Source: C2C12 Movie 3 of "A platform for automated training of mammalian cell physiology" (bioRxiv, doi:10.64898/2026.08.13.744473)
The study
The authors built a device that sends timed pulses of drugs through microfluidic culture chambers while a moving fluorescence microscope repeatedly images the cells, and they analyse the responses of single cells.

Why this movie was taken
It shows one of three replicate chambers in a test with a fixed stimulus schedule. C2C12 cells (mouse skeletal muscle myoblasts) stably express GCaMP6f, a cytoplasmic calcium reporter (brighter when calcium rises). Single greyscale panel, 10X objective, no clock, scale bar or stimulus marker. Normal medium is perfused first (10 or 15 min; the paper gives both), then three trains of five pulses of 5% DMSO medium (2 min DMSO, 8 min normal medium), with 30 min rests of normal medium between trains. Images were taken every 21 s; the file has 553 frames. The movie is downsampled to 10%; from the stated calibration, one pixel is about 5.6 µm and the field about 2.5 mm.

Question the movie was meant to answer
Does the GCaMP6f fluorescence of individual cells change over the schedule of DMSO pulses, in which cells and when, and do the cells change position or shape?

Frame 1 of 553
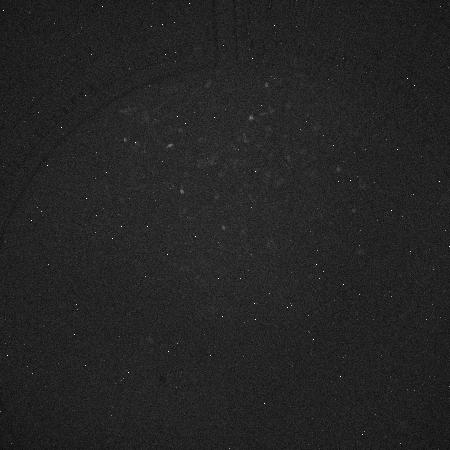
These are undifferentiated C2C12 myoblasts, single muscle precursor cells attached to the floor of a perfused chamber. In resting cells generally, plasma-membrane pumps and exchangers, together with SERCA pumps filling the endoplasmic reticulum, hold cytosolic calcium near 100 nM, far below the millimolar level outside. Opening store or plasma-membrane channels lets calcium flood in; the pumps then clear it. GCaMP6f reports this because calcium-bound calmodulin grips its M13 peptide and brightens the attached GFP.

The schedule will test whether brief 5% DMSO evokes such rises, and whether repeated pulses and rests alter the response. In astrocytes 0.5% DMSO already mobilises calcium from the endoplasmic reticulum (PMC10706453), whereas in DC-3F cells calcium leak through DMSO-loosened membranes was almost absent below 10% (PMC3404987), so store release is more likely here than crude permeabilisation. At roughly 0.7 M, DMSO also imposes a transient osmotic load, so the cells might shrink before it equilibrates.

Most cells now appear to be at low calcium, as expected in normal medium: they are barely visible soft patches inside the curved chamber edge. A few compact or slightly elongated cells, a few tens of micrometres long, are brighter. They may have higher calcium, more reporter or a rounder, thicker body; one frame cannot separate these. The sharp single-pixel points are probably camera noise, not active cells.

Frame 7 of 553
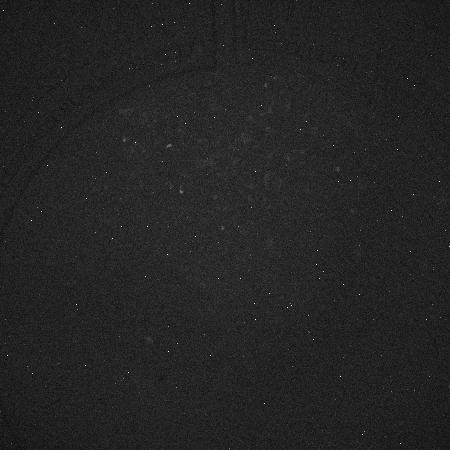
A few myoblasts appear to be firing brief calcium rises of their own, each at a different time, while most stay at low calcium. One compact cell near the upper chamber edge, among the brightest at first, fades within a few images without moving, so its brightness was at least partly raised calcium. Another cell, nearer the field centre, brightens and dims within about one image, and an isolated lower cell, faint before, is now brighter. The lack of synchrony argues against a shared medium change, and this should still be the normal-medium period.

Probably IP3 receptors release stored calcium in bursts, perhaps driven by serum factors or flow, and SERCA and plasma-membrane pumps clear it. GCaMP6f itself decays faster than the sampling interval, so short rises may be missed.

Other compact cells stay bright, more consistent with high reporter, a thick body or chronically raised calcium. No cell clearly migrates or changes shape.

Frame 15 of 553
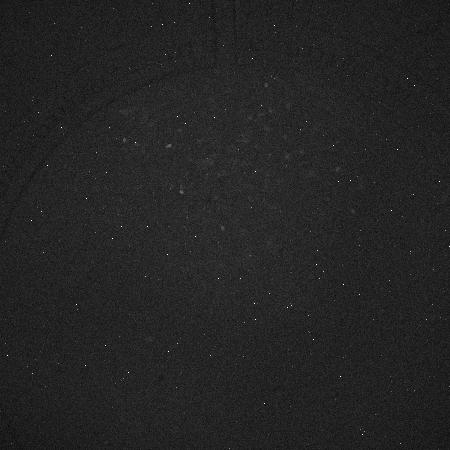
The myoblasts still appear to be at rest, with sparse, independent calcium rises and no shared response, as expected in normal medium. The clearest is at frame 8, in the same upper central cell that was among the brightest at the start: it brightens for one image and is again one of the faint patches by the next, without moving. A second rise in the same place, reversing just as fast, fits repeated cytosolic calcium pulses with pumps restoring the low level, better than a change in reporter amount or cell shape. Whether stores or plasma-membrane entry supplied the calcium cannot be told here.

The isolated lower cell, bright earlier, is now barely visible, so its rise was probably also temporary, though it is close to the noise.

The compact bright cells to the left and near the centre hold both brightness and position. Their steadiness favours high reporter content or a thick body over repeated firing, though chronically raised calcium remains possible. No cell clearly shrinks or migrates.

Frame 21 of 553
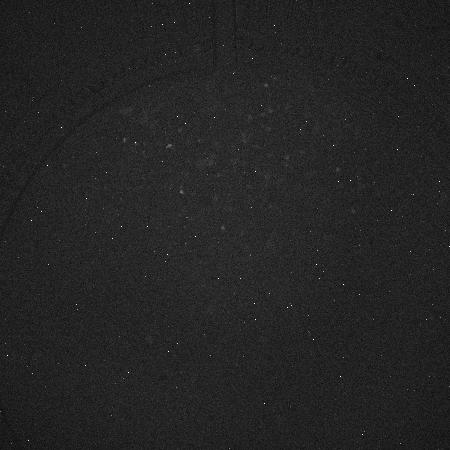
Two myoblasts now appear to be firing repeatedly rather than once. The isolated lower cell brightens at frame 16, sinks back to barely visible, brightens again three images later at the same spot, and is dim again now. This strengthens the earlier tentative reading of its rise as a real calcium pulse. The upper central cell that was bright at the start and at frame 8 brightens once more, for a single image at frame 20, out of step with the lower cell.

Repeated brief pulses with recovery fit calcium oscillators: in other cells, rising calcium first opens and then inhibits IP3 receptors, and pumps clear the cytosol and refill the store before the next release. Repeated channel entry could look the same, and one-image pulses are too sparsely sampled to give a reliable period.

With no shared rise, these look like spontaneous events in normal medium, giving a baseline for judging DMSO. The compact bright cells hold steady, and no cell clearly moves or shrinks.

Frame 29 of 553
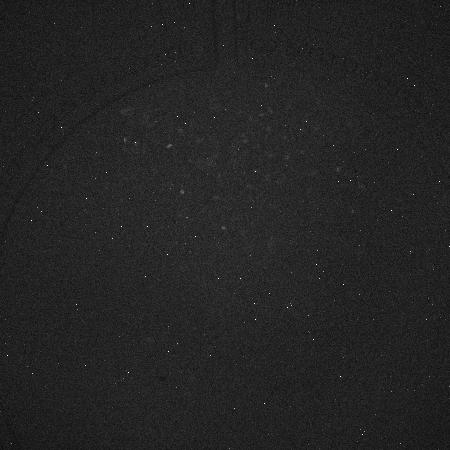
Independent calcium pulses continue in normal medium, and the upper central myoblast has now fired at frames 2, 8, 20 and 27, each time for about one image and at the same spot. This strengthens the oscillator reading for that cell, although the gaps of 6, 12 and 7 images may include a pulse that fell between images, so I would not assign a period. The lower isolated myoblast also pulses once more, at frame 22, and then stays faint and still. Its irregular firing fits a store that releases when it happens to be refilled, or occasional channel entry.

The compact cell near the field centre nearly doubles in brightness for one image at frame 25, then returns to its usual level. A compact cell can therefore add a calcium rise to a bright baseline, so its reporter was not saturated; the left-hand compact cell remains steady.

Neighbours do not follow, so these look cell-autonomous, with no spreading wave or shared response to suggest DMSO. No cell clearly shrinks or migrates.

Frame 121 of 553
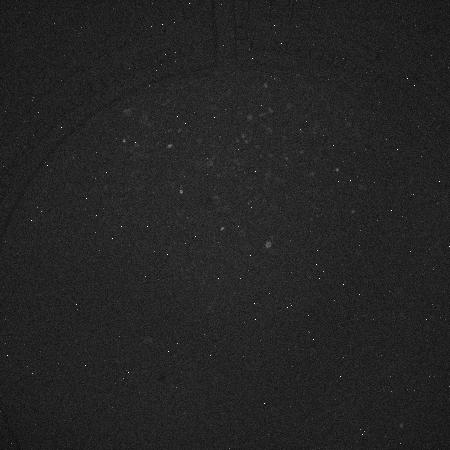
The myoblasts now respond together, repeatedly: shared calcium rises come at frames 31, 49, 67, 85 to 86 and 103, which fits the five pulses of the first DMSO train. Out of about 70 cells that ever brighten clearly, 8 or 9 respond to each early pulse and 15 to the last. The left-hand compact cell roughly quadruples in brightness at four of them, with only a weak rise at 86; the central compact and isolated lower cells join too. Cells near the channel opening into the chamber rise first and the isolated cell, farthest from it, one or two images later, as expected if arriving medium is the trigger. DMSO, its osmotic change or flow could open stores or channels. The chamber walls stay equally sharp, which argues against a focus shift.

Calcium falls back in three or four images, so clearance works and no lasting leak appears.

Unsynchronised pulses persist. The central cell fires alone at 106 and 117, and the cell below it, active earlier too, fires at 116, 121 and 124. The left-hand cell looks shorter and rounder than at frame 29, perhaps contracted, though slow focus drift may contribute; none clearly migrates.

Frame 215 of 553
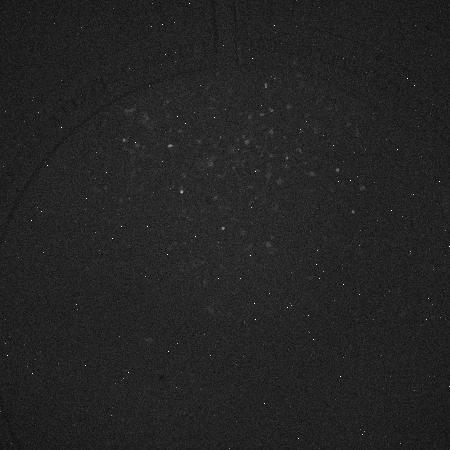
After a rest without shared rises (frames 108 to 182), a second train begins: the myoblasts raise calcium together at frames 183 to 184 and again at 211 to 212. More cells take part than before, 19 and then 25 of about 70, so the rest has not cost them responsiveness. The left-hand cell flares at both, and so does the central compact cell, one image later, to about four times its resting brightness. The cells nearest the channel opening again lead and the distant isolated cell follows, which favours medium arriving across the chamber.

The response has two parts: a peak of one or two images, then a lower plateau to about frames 187 and 215, some 2 min at 21 s per image, as long as a DMSO pulse. The lower-left cell shows mainly the plateau, about half above its baseline. Chamber walls keep the same sharpness, so focus does not explain it; continued release or entry probably does, though DMSO or shrinkage could also alter brightness slightly.

Single cells still fire alone, the central one at 145, an upper central one at 191 and another right of the left-hand cell at 194. Cells hold position.

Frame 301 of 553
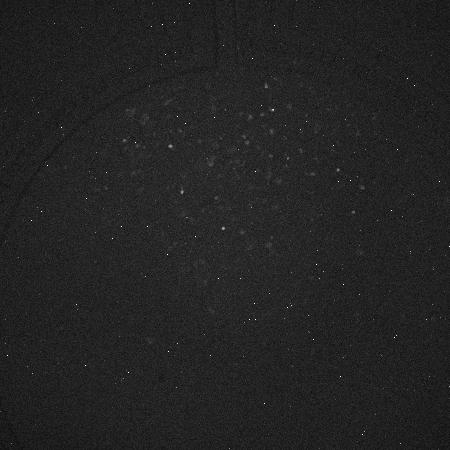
The myoblasts complete the train with three more shared calcium rises, at frames 240, 268 and 297, each 28 or 29 images after the one before, about 10 min at 21 s per image. This matches the DMSO pulse cycle, so arriving DMSO, its osmotic change or the flow switch is very probably the trigger. Between pulses the cells go back to low calcium, showing that stores or entry pathways recover within one cycle.

The left-hand and central compact cells and the distant isolated cell respond every time, whereas the cell near the left chamber edge flares strongly at 240, hardly at 268 and moderately at 297. Responsiveness therefore varies within one cell as well as between cells, perhaps with store filling or the phase of its own oscillations. A cell to the right of the upper central cluster responds more strongly at the last two pulses than at 240. The lower-left cell again shows a low plateau rather than a flare, suggesting weaker coupling between stimulus and release.

By now the peaks have passed, but several cells are still slightly raised, as expected near the end of a 2 min pulse. Cells hold position without clear shrinkage or loss.

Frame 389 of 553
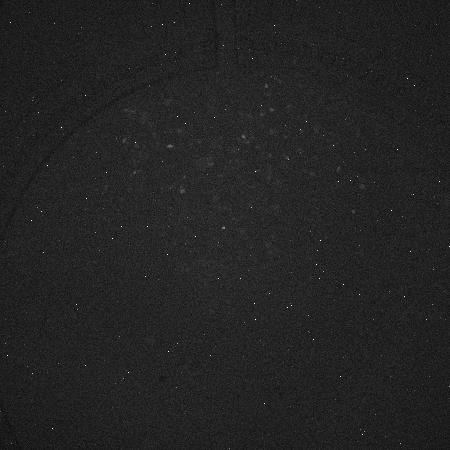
The myoblasts are back at low calcium, with no shared rise since the last pulse ended around frame 302. Eighty-seven quiet images, about 30 min, identify this as the rest between trains. Cells look dimmer than at frame 301 because calcium was then still slightly raised; their pumps have now cleared it.

Spontaneous activity goes on. Two neighbouring upper central cells fire separately: one at 345, 364, 367, 383 and 388, the other at 365 and again now. The compact central cell also fires alone at 369 and 387. Repeated firing without a shared stimulus fits release from refilled stores, though repeated channel entry remains possible, and the intervals are too irregular for a period.

The left-hand cell looks more elongated than just after the train, its long axis roughly a quarter longer by frames 370 to 400. It was also longer before the first train than after it, so it may contract during stimulation and relax or spread in the rest. The chamber walls are not clearly less sharp, but the cell is only a few pixels long, and not all cells change in the same way. None clearly migrates.

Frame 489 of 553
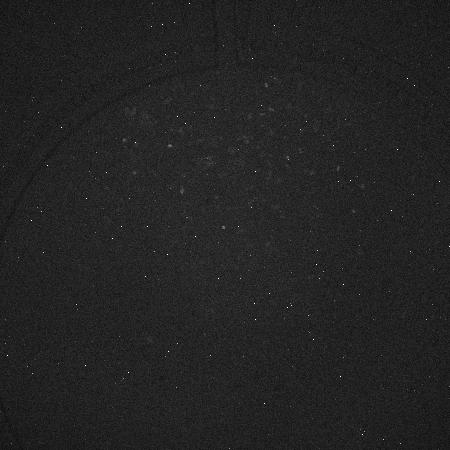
The third train has begun, and the myoblasts respond more widely than before, with shared calcium rises at frames 411, 439 and 468. The first comes 114 images after frame 297, 40 min at 21 s per image, as scheduled. About 25 to 27 of 70 cells respond to each, against 19 to 25 in the previous train. The cell near the left chamber edge, weak or variable earlier, now flares to four or five times its resting level at all three, and even the lower-left cell more than doubles at 412. Repeated exposure therefore does not desensitise these cells and may sensitise some, for example by loading stores more fully.

The rise again moves away from the channel opening: cells near it peak at 468, more distant ones at 469. Such a front favours arriving medium as the trigger. The left-hand cell is almost down by frame 471, while the central cell and cluster are still raised; most have settled by 475, when a 2 min pulse should have ended.

Single cells still fire alone, the central one strongly at 407 and an upper central one at 485. Cells keep their places, with no clear shrinkage or loss.

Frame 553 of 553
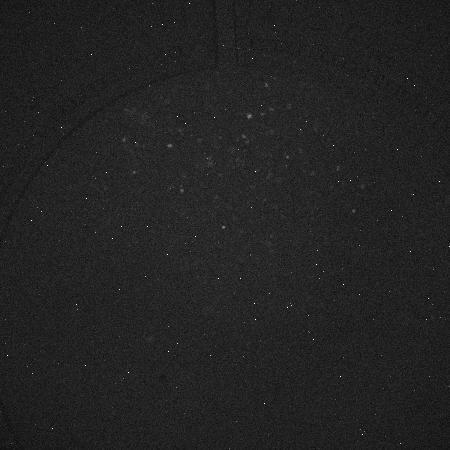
The myoblasts make two more shared calcium rises, at frames 496 to 499 and 525 to 527, and clear both, completing the third train. They follow the last rise and each other by 28 or 29 images, the 10 min pulse cycle, and draw in 29 and 31 of about 70 cells, the widest responses of the movie. The left-hand and central compact cells, the cell near the left chamber edge and the one right of the upper central cluster flare both times. The distant isolated cell again peaks last, at 527, and the lower-left cell more than doubles briefly at 498 but rises less at 525. Most cells have settled by 532, so repeated pulses have left no lasting leak or overload.

The upper central cell that has fired on its own since the start now fires faster: about eleven brightenings from 515 to now, including 539, 546 and 553, with dimming between. It quickened before the last pulse, so that pulse did not start the run. Probably its stores release repeatedly, with cycles of channel entry as an alternative.

None clearly migrates, shrinks or detaches; positions stay within about one pixel, 6 µm.

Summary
C2C12 myoblasts keep cytosolic calcium low with pumps and exchangers; opening store or membrane channels gives a rise, which GCaMP6f reports and the pumps clear. Through frame 29 a few cells pulse independently. Shared rises then come at frames 31, 49, 67, 86 and 103, at 183, 211, 240, 268 and 297, and at 411, 439, 468, 496 and 525: fifteen rises in three trains of five, with no shared rise in either rest.

Later spacing is about 28.5 frames, 10 min at 21 s per frame; 297 to 411 is 40 min, as scheduled. The first train has 18-frame steps, so early images were probably about 33 s apart or some were dropped. Neighbouring images are all distinct. The two replicate chambers show nearly the same timing, the first pulse being weakest there. Cells recover between rises, and some keep firing alone.

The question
Yes for calcium. Of about 70 cells that ever brighten clearly, 8 to 15 respond to each pulse of the first train, 19 to 25 in the second and 25 to 31 in the third; 26 follow at least five pulses and 31 follow none. The left-hand cell flares at 14 pulses and rises weakly at frame 86. Chamber walls do not change sharpness at the pulses, so focus is not the cause. The rise starts near the channel opening and reaches cells about 1.5 mm away some 40 s later, as expected of arriving medium. Without a DMSO-free switch, DMSO cannot be separated from its osmotic change or from flow. Cells stay within about 6 µm of their places. The left-hand cell looks shorter after trains and longer in rests, but this is near the resolution limit.

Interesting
1. The response has a peak of one or two images and then a lower plateau ending after about 2 min, the length of a DMSO pulse. The plateau suggests that cells respond while DMSO is present, not only to the switch; its timing is fairly sure, its cause is not. In astrocytes 0.5% DMSO evokes transient and sustained phases, with the transient abolished by emptying the stores in calcium-free medium (PMC10706453), while in DC-3F cells membrane leak was almost absent below 10% (PMC3404987). Test with longer pulses, matched-osmolarity and medium-only switches, thapsigargin and calcium-free medium, and a calcium-insensitive reporter.

2. The response does not fade. The cell near the left chamber edge is weak in the first train and flares at every pulse of the third, and the usually weak lower-left cell more than doubles at 412 and 498. Growth after the first train also appears in both replicates, but coarser early sampling could hide short peaks; growth from the second to the third is small and less sure. Store loading could explain it. Test with uniform sampling and reversed or single trains, then normalise with ionomycin.

3. One upper central cell fires from frame 2, before any DMSO, through the rests, and faster from 515 to the end; a close neighbour fires at 365, 389 and 485. They may be IP3-receptor oscillators that DMSO does not need to start. Repeated firing is sure, the late speeding is one cell only. Compare event rates with unstimulated chambers and block IP3 receptors.

